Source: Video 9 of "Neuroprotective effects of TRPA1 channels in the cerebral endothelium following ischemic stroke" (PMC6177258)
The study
The authors image calcium in the endothelium of mouse brain surface (pial) arteries to study the ion channel TRPA1, which lets calcium into cells, and its role in how these arteries respond to low oxygen.

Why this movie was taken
It belongs to a three-movie set of one field of view (untreated, 4-HNE, then 4-HNE with inhibitor); this is the third. The artery, from a Tek:Gcamp6f mouse, is cut open and pinned flat, endothelium facing up. Only endothelial cells express the calcium sensor GCaMP6f (grayscale, brighter when calcium rises). The bath contains 4-HNE (1 µM), a lipid peroxidation product known to activate TRPA1, and A967079 (1 µM), a selective TRPA1 blocker. The caption says EGTA-AM and CPA were present, but the text and companion movies say this set was made without them; this is unresolved. Single panel, epifluorescence, 60x objective, 37°C. The printed clock runs 00:00 to 00:29, read as seconds; 1000 frames. No scale bar; the methods give a 512 × 512 pixel field at 0.27 µm per pixel, about 138 µm wide.

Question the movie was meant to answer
What calcium activity, if any, do the endothelial cells show with 4-HNE and the TRPA1 blocker together, and where?

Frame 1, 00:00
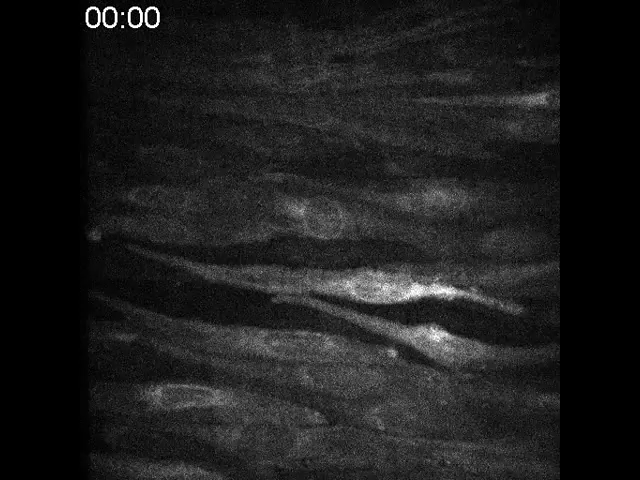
This is the inner lining of a pial artery: a sheet of long, thin endothelial cells, aligned in one direction, as arterial endothelium typically aligns with flow. Oval nuclei show as dimmer centres with brighter rims, since GCaMP6f sits mostly in the cytosol. From other work, cytosolic calcium in these cells is kept low by pumps and rises locally when channels open: TRPA1 admits calcium across the plasma membrane, and IP3 receptors release it from the endoplasmic reticulum. Calcium entering through TRPA1 can itself trigger IP3 receptors, and the local rise opens potassium channels that hyperpolarise the endothelium and, through gap junctions, relax the muscle beneath [PMC8151290].

The label says 4-HNE opens TRPA1 here while A967079 blocks it. However, the paper's untreated movie of this field is the same recording, frame for frame, at a different brightness. The two labels cannot both be right, so the cells seen here may be blocked or simply unstimulated.

At the start, most cells are dim and fairly even, consistent with low calcium. Two neighbouring spindle-shaped cells are much brighter, most strongly around and just beside the nucleus, and so is the tapering end of another cell far from them. One frame cannot tell raised calcium from more sensor or thicker cytoplasm. The dark strips beside the bright pair are probably cells with little sensor, or gaps.

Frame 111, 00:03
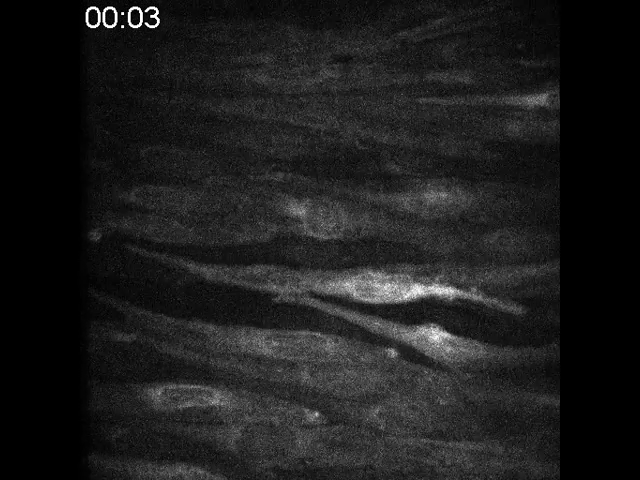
Resting calcium stays low across most of the endothelium, but small parts of individual cells rise briefly while the rest of the sheet stays level. A compact spot in a dim cell far above the bright pair fires twice, at about 0.8 and 1.8 s, and a thin cell alongside the tapering end lights up near 1.5 s. In a dim cell above the pair, beyond the one with the round nucleus, an elongated patch about 11 by 4 µm doubles in brightness near 00:02 and fades within about half a second, without filling the cell or entering its neighbours. A smaller spot, just beyond the cell with the bright-rimmed nucleus, also fluctuates; it is strongest near 00:02 and still stands out now.

Such brief, confined signals suggest a small cluster of channels opening, with calcium then buffered and pumped away. IP3 receptors, TRPA1 or another entry channel could each do this. The bodies of the bright pair barely change, which favours more sensor or thicker cytoplasm as the cause of their brightness. They are not silent, though: the edge of the upper cell's process flashes at about 0.3 s and twice more between 2.4 and 2.9 s.

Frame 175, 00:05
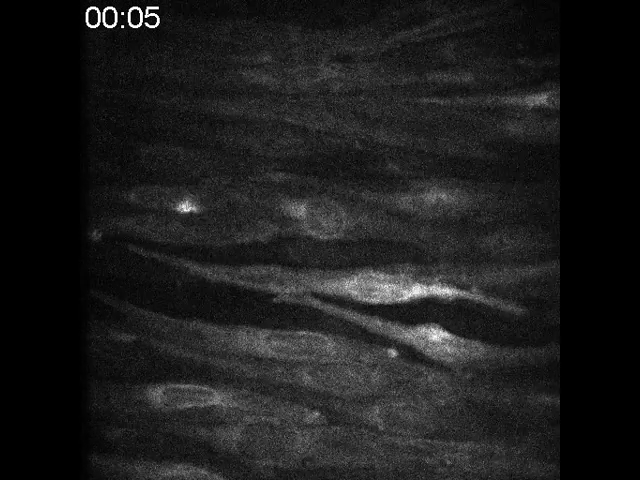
Single sites within the endothelium keep releasing or admitting calcium in brief bursts, and the active site changes from cell to cell. A spot about 3 µm wide flashes at the turn from 00:03 to 00:04 in a dim cell far above the bright pair, reaching about four times its resting level. Within a tenth of a second it widens into a patch roughly 10 µm across, and it loses half its height in about a quarter of a second, as expected if the source closes while calcium diffuses, is buffered and is pumped out. Both bright cells also flash briefly along their thin processes near 3.5 s, while their cell bodies stay level. The spot beyond the bright-rimmed nucleus has faded.

At 00:05 a comparably strong signal, about 6 µm long, appears at one end of a faint oval nucleus in another cell, having been absent a tenth of a second earlier. The rest of that cell and its neighbours stay level, so there is no sign of a travelling wave. Endoplasmic reticulum is usually dense around the nucleus, so IP3-receptor release is plausible, but position alone cannot exclude entry from outside.

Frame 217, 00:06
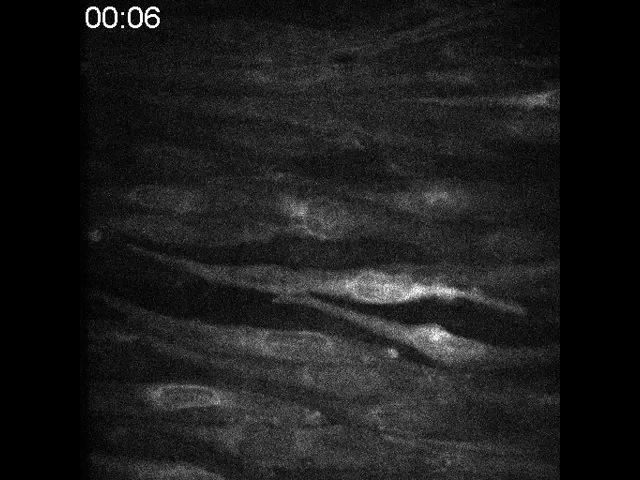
The burst beside the faint nucleus ends quickly and then fires again, weakly, so its source is a fixed site that can reopen. The signal peaks a fraction of a second after the last note with a halo around its core, becomes a dimmer, rounder patch within about 0.2 s, and is nearly gone by 0.4 s. This fits channels closing while calcium diffuses, binds buffers and is pumped away. About 1 s after the bright flash, a fainter patch appears at the same place and fades by the current frame.

A second, smaller site, about 2 to 3 µm wide, flashes near 5.7 s in a dim cell farther from the bright pair, then flickers for about a second with a faint short streak beside it before fading. Neither burst recruits its whole cell or a neighbour.

Repeated firing at one site does not identify the source: in other cells IP3-receptor calcium puffs recur at a few immobile clusters [PMC8302619], and plasma-membrane TRP channels can also reopen in place. TRPA1 itself cannot be excluded, because the drug label of this recording is in doubt.

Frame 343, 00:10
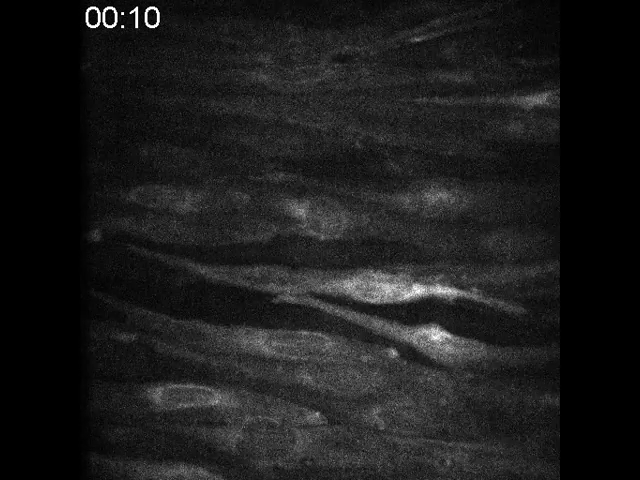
Sites in separate endothelial cells keep reopening. In the dim cell well above the bright pair, the spot that fired at 5.7 s starts to rise near 8.0 s and peaks at 00:08. It is weaker but still visible about 0.6 s later and almost gone after another 0.6 s, much as after its first firing and slower than the quarter-second bursts elsewhere, so channels there may keep flickering open while calcium is being cleared. The site beside the faint nucleus refires near 8.8 s, and a second small site in what appears to be the same cell fires at about 9.1 and 10.1 s. A small spot just below the lower bright cell flashes at 00:09, when the site beyond the bright-rimmed nucleus also fluctuates.

The bright pair joins in locally: the upper cell's process flashes near 6.8 s and the lower cell's process at 10.1 s, with both bodies level. By 00:10 a thin cell far from the pair shows a new narrow streak about 6 µm long, whose shape may simply reflect thin cytoplasm confining the calcium.

No burst visibly spreads to a neighbour, so the sites appear to act independently. Whether they use stored or entering calcium remains open.

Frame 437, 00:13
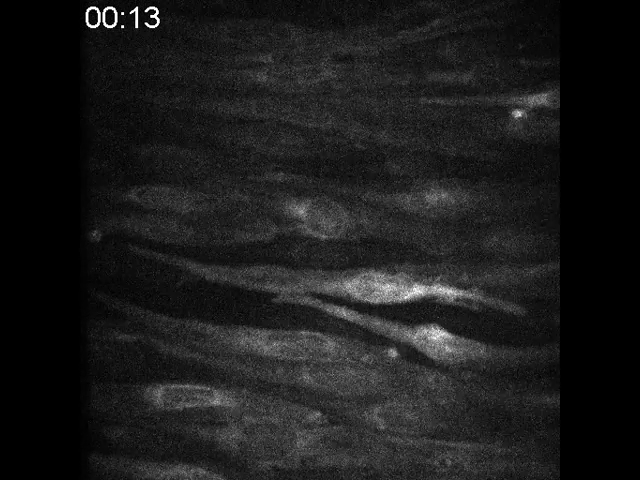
Calcium bursts continue at separate sites and now involve the bright tapering end of the cell far above the pair. Calcium there doubles within about half a second of the last note, remains raised half a second later with a less compact peak, and returns to its earlier level after roughly 1 s, while the rest of the process stays steady. That end's standing brightness is thus probably sensor content or thickness, with a brief signal added on top.

Known sites also reopen: the fleck in the dim cell well above the pair at 11.4 s, and the spot at one end of the faint oval nucleus near 10.8 and 11.8 s. The thin cell's streak has faded. Near 13.0 s both bright cells flash along their processes, the upper one along its lower edge and the lower one in its thin arm, while their bodies stay almost level.

At 00:13 a compact spot, about 4 µm wide, starts to fire just beside the tapering end, probably in the adjoining cell. The tapering end has been back near baseline for about a second, so direct spread from its large burst is unlikely. The nearly simultaneous flashes in the bright pair lie tens of micrometres away and may be coincidence. Their source remains open.

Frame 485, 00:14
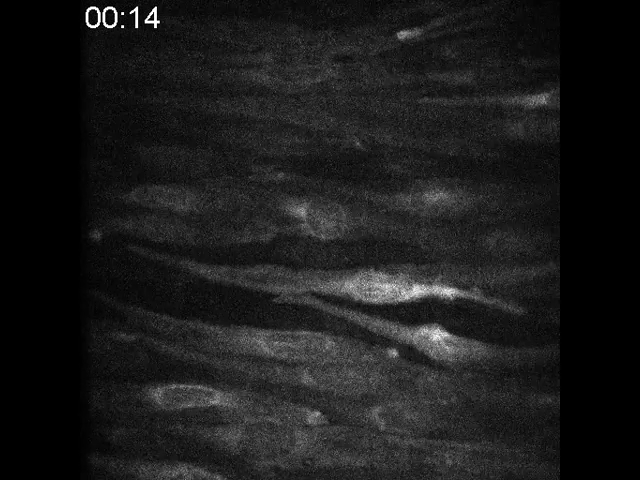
Calcium sites in separate endothelial cells keep firing, each switching off before its signal can cross the cell. Beside the bright tapering end, the new burst climbs to about five times its resting level at 13.2 s, the strongest so far. It becomes a dimmer patch about 8 µm wide within roughly a quarter of a second, and is nearly gone a quarter-second later. That order fits release or entry stopping first, while the calcium already admitted spreads, is buffered and is pumped out. The tapering end itself does not brighten appreciably, which supports the burst belonging to the adjoining cell.

As that signal fades, a site about 4 µm wide flashes to more than four times baseline in a dim cell below the pair, well away from the pair's nuclei, and is gone within about half a second. The 3 µm fleck in the dim cell well above the pair reopens at 14.3 s and weakens within about a quarter-second. By 00:14 a short stretch of a thin cell far above the pair lights up, about 5 µm from the 00:10 streak and apparently in the same narrow process.

The wide separation, with no front between them, argues against a wave. The calcium source remains unresolved.

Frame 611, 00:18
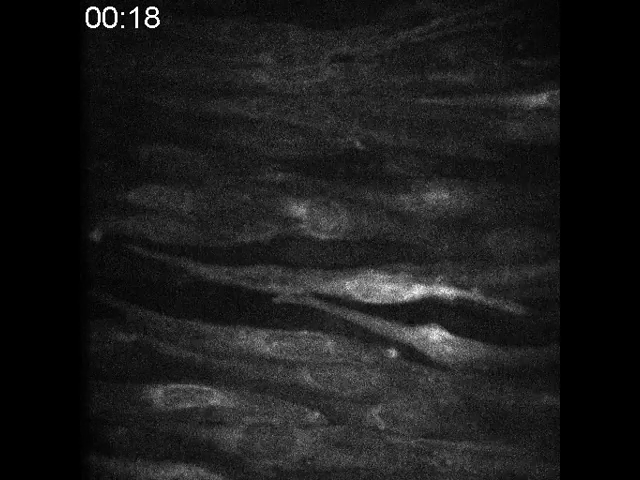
The endothelium keeps producing brief local bursts, and several sites reopen. The short stretch lit in the thin cell far above the pair is dark within about half a second. At 14.8 s the site in the dim cell below the pair fires again. In the cell with the faint nucleus, its two known sites light up almost together, joined by a dimmer rise over roughly 20 µm, so here calcium reaches much of the region around the nucleus instead of staying at one point.

Near 00:16 the strong site beside the tapering end reopens, about fourfold and again spreading over several micrometres, while the fleck in the dim cell well above the pair brightens at the same time. At 00:17 a thin cell alongside the tapering end lights up along a streak roughly 10 µm long, the same place as at 1.5 s, and is back to baseline about half a second later while the tapering end stays level. The fleck above the pair fires once more at 00:18, nearly threefold, and fades just before the current frame.

A fixed cluster that can reopen remains the simplest reading. Activity is intermittent at each site, compatible with IP3-receptor release, TRPA1 or another entry channel.

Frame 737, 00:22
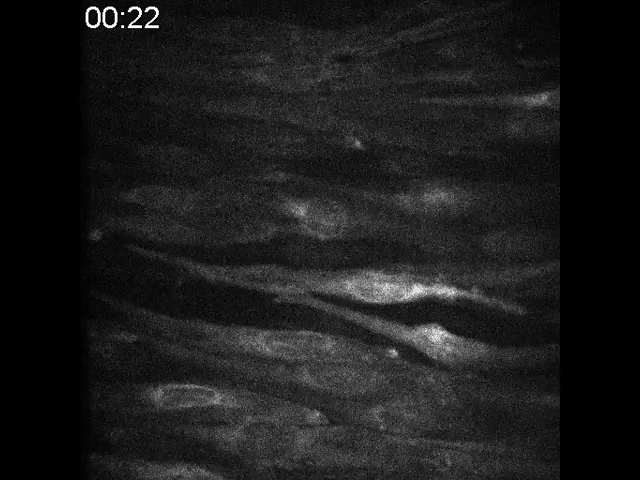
The endothelium does not fall quiet; it goes on firing at scattered sites, some new and some reopening. The tapering end far above the pair brightens again near 18.8 s, more weakly than before. Near 00:19 a 5 µm spot flashes at one end of the oval nucleus in the cell just below the pair, and the site in the dim cell below the pair's far end reopens. The upper bright cell flashes along the edge of its process at 20.0 s, and a fine line in a cell below the pair brightens for about 0.3 s near 20.5 s. The line rises and falls without its surroundings, so a local calcium rise is more likely than refocusing.

Three sites follow within half a second at 00:21: the strong one far above the pair that first fired near 4 s, a broad dim patch about 13 µm long in another distant cell, and a 3 to 4 µm spot at one end of a faint oval nucleus below the pair. Each fades within about half a second. They are far apart with no front between them, so they look independent.

By 00:22 the known fleck in the dim cell well above the pair is lit once more. Nothing here separates store release from TRPA1 or another entry channel.

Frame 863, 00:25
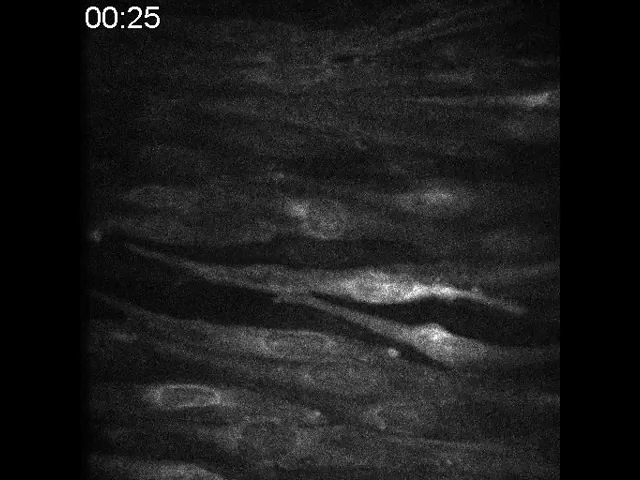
Known calcium sites reopen across the endothelium, so the active channels appear to be anchored in place. The site beyond the bright-rimmed nucleus, below the bright pair, brightens modestly just after the last note, then flashes near 00:25 with a core about 3 µm wide, while the fine line beside it and the nearby nucleus stay level. This favours real calcium release or entry over refocusing; the persistent faint patch may be resting sensor or thicker cytoplasm.

The broad patch in the distant dim cell fires near 23.0 and 24.7 s, each time about threefold, then weakly near the current frame. The strong site far above the pair fires near 23.6 s as a sharp core that halves within about 0.2 s. The spot at the end of the oval nucleus below the pair reopens at 23.8 s, and the fleck in the dim cell well above the pair at 24.3 s. The lower bright cell's process also flashes near 22.5 s.

These bursts alternate between cells and no wave joins them. Local calcium feedback could make a cluster fire, close and recover, which is a guess; IP3 receptors, TRPA1 and another entry channel all remain possible.

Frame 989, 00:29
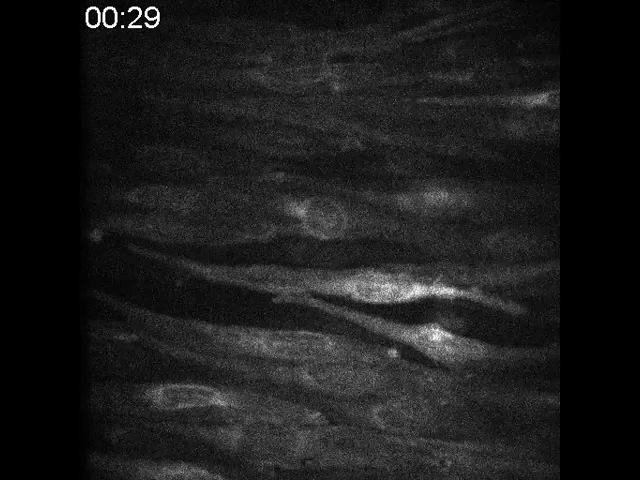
The endothelium keeps signalling from the same anchored sites and then produces a stronger, double burst far above the bright pair. The fleck in the dim cell well above the pair fires near 26.1, 27.5 and 29.4 s, and the broad patch in the distant dim cell near 27.0 and 27.8 s. The upper bright cell's process flashes near 26.1 and 28.5 s. Near 28.0 s the small spot just below the lower bright cell, last lit near 00:10, reopens.

At about 28.8 s the site that first fired near 4 s, and again near 21 and 23.6 s, flashes with a core 3 to 4 µm wide. It fires again 0.3 s later, before the first rise has cleared, with a dimmer halo roughly 10 µm across, suggesting calcium spreading from a concentrated source. Only a faint fleck remains in the current frame. Another distant cell lights up over about 6 µm at the time of the second flash. In the current frame a haze about 8 by 4 µm fills part of the dark strip between the pair, having roughly doubled there within about 0.2 s, so the strip probably contains a low-sensor cell whose calcium has risen.

No wave links these events, and IP3 receptors, TRPA1 and another entry channel all remain possible.

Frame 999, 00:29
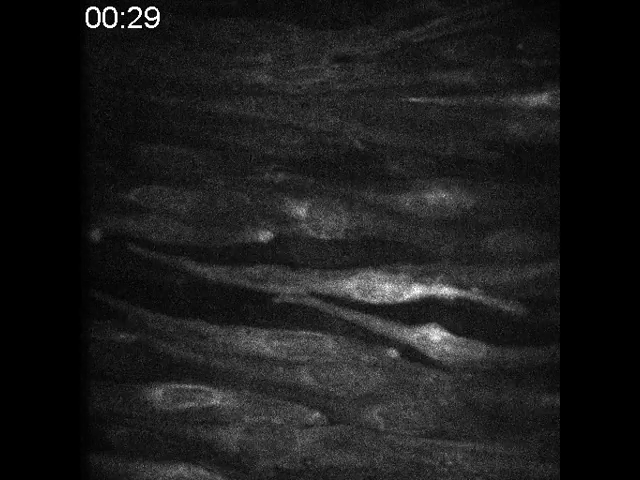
In the last third of a second the endothelium fires one more confined calcium burst, this time close to the bright pair. A spot about 4 to 5 µm long rises within roughly 0.2 s to about twice its resting level, at the edge of a dim cell between the round nucleus and the pair, beside the dark strip. It had not fired before in this recording and is still lit when the movie ends, so its decay is not recorded. The rest of that cell stays level, and nearby structures keep their focus, so refocusing is unlikely to be the cause. In the final frames the thin part of the tapering process far above the pair also begins to brighten.

The faint fleck left by the burst far above the pair disappears, consistent with calcium being cleared. The haze between the pair also fades, having lasted only about 0.2 s at half height, which fits a brief calcium rise there, though out-of-focus light is possible.

The endothelium thus sustains local calcium bursts at many independent, often reopening sites. Stored calcium released through IP3 receptors could sustain them, but TRPA1 or another entry channel is not excluded, and the recording's uncertain drug label prevents attributing them to TRPA1 block.

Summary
The endothelium keeps resting calcium low, and channel clusters open briefly to create local rises that buffering and pumps then clear. Over the whole 29 s, bursts arise at more than a dozen sites with no sustained quiet period. Most last about a quarter of a second at half height, with cores of 2 to 7 µm that often spread to about 10 µm; slower ones take about a second. Strong bursts reach four to five times baseline near 4 s (far above the pair), 5.3 s (beside a faint nucleus), 13.2 s (beside the tapering end) and 13.6 s (below the pair). Many sites reopen: a fleck in the dim cell well above the pair fires at least ten times from 5.7 to 29.4 s, the site seen at 4 s fires again near 21, 23.6, 28.8 and 29.1 s, and the one beside the tapering end at 16 s. The bright pair's cell bodies stay nearly steady, but their thin processes flash repeatedly. At 14.8 s two sites in one cell fire together over roughly 20 µm, yet no wave visibly reaches a neighbour. A final burst, beside the dark strip, is still lit at the end.

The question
Answered for this recording, but not securely for the blocker. The endothelium shows frequent local calcium bursts, confined to parts of cells and scattered across the sheet: at the ends of nuclei, in thin processes and near cell edges. However, this file is the same recording as the paper's untreated movie, frame for frame, at a different brightness. One of the two is presumably misplaced, so the activity could be either the untreated state or the state with 4-HNE and A967079. The 4-HNE movie of this field is a different recording with roughly three times as many bursts and active sites by the same rough count. It therefore shows more activity than this recording, but the comparison cannot show whether the blocker reversed the effect. The channel is also unidentified: IP3 receptors, TRPA1 and other entry channels remain possible, and TRPA1 entry can trigger IP3-receptor release [PMC8151290]. If CPA was present, emptied stores would make IP3-receptor release less likely.

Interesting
1. Fixed sites reopen many times, most clearly the fleck in the dim cell well above the pair, at irregular gaps of roughly 1 to 4 s. This could mean anchored channel clusters, as known for IP3 receptors in other cells [PMC8302619]; I am confident of the repetition, not of the channel. Test with IP3-receptor inhibition, store depletion and calcium-free bath separately, then stain the sites for IP3 receptors and TRP channels.

2. The two bright cells fire only in their thin processes, especially one edge of the upper cell, while their bodies stay steady. The bodies may carry more sensor, which could buffer calcium and hide small events, or the channels may be concentrated in the processes. Test with a ratiometric dye, or ionomycin followed by calcium chelation, to compare sensor content and resting calcium.

3. Some sites lie at cell edges, such as the last burst beside the dark strip, and may mark junctions or contacts with the muscle beneath, where TRPA1 and IP3 receptors are enriched in these arteries [PMC8151290]. The link is a guess. Test by mapping many bursts against junction staining and holes in the internal elastic lamina.

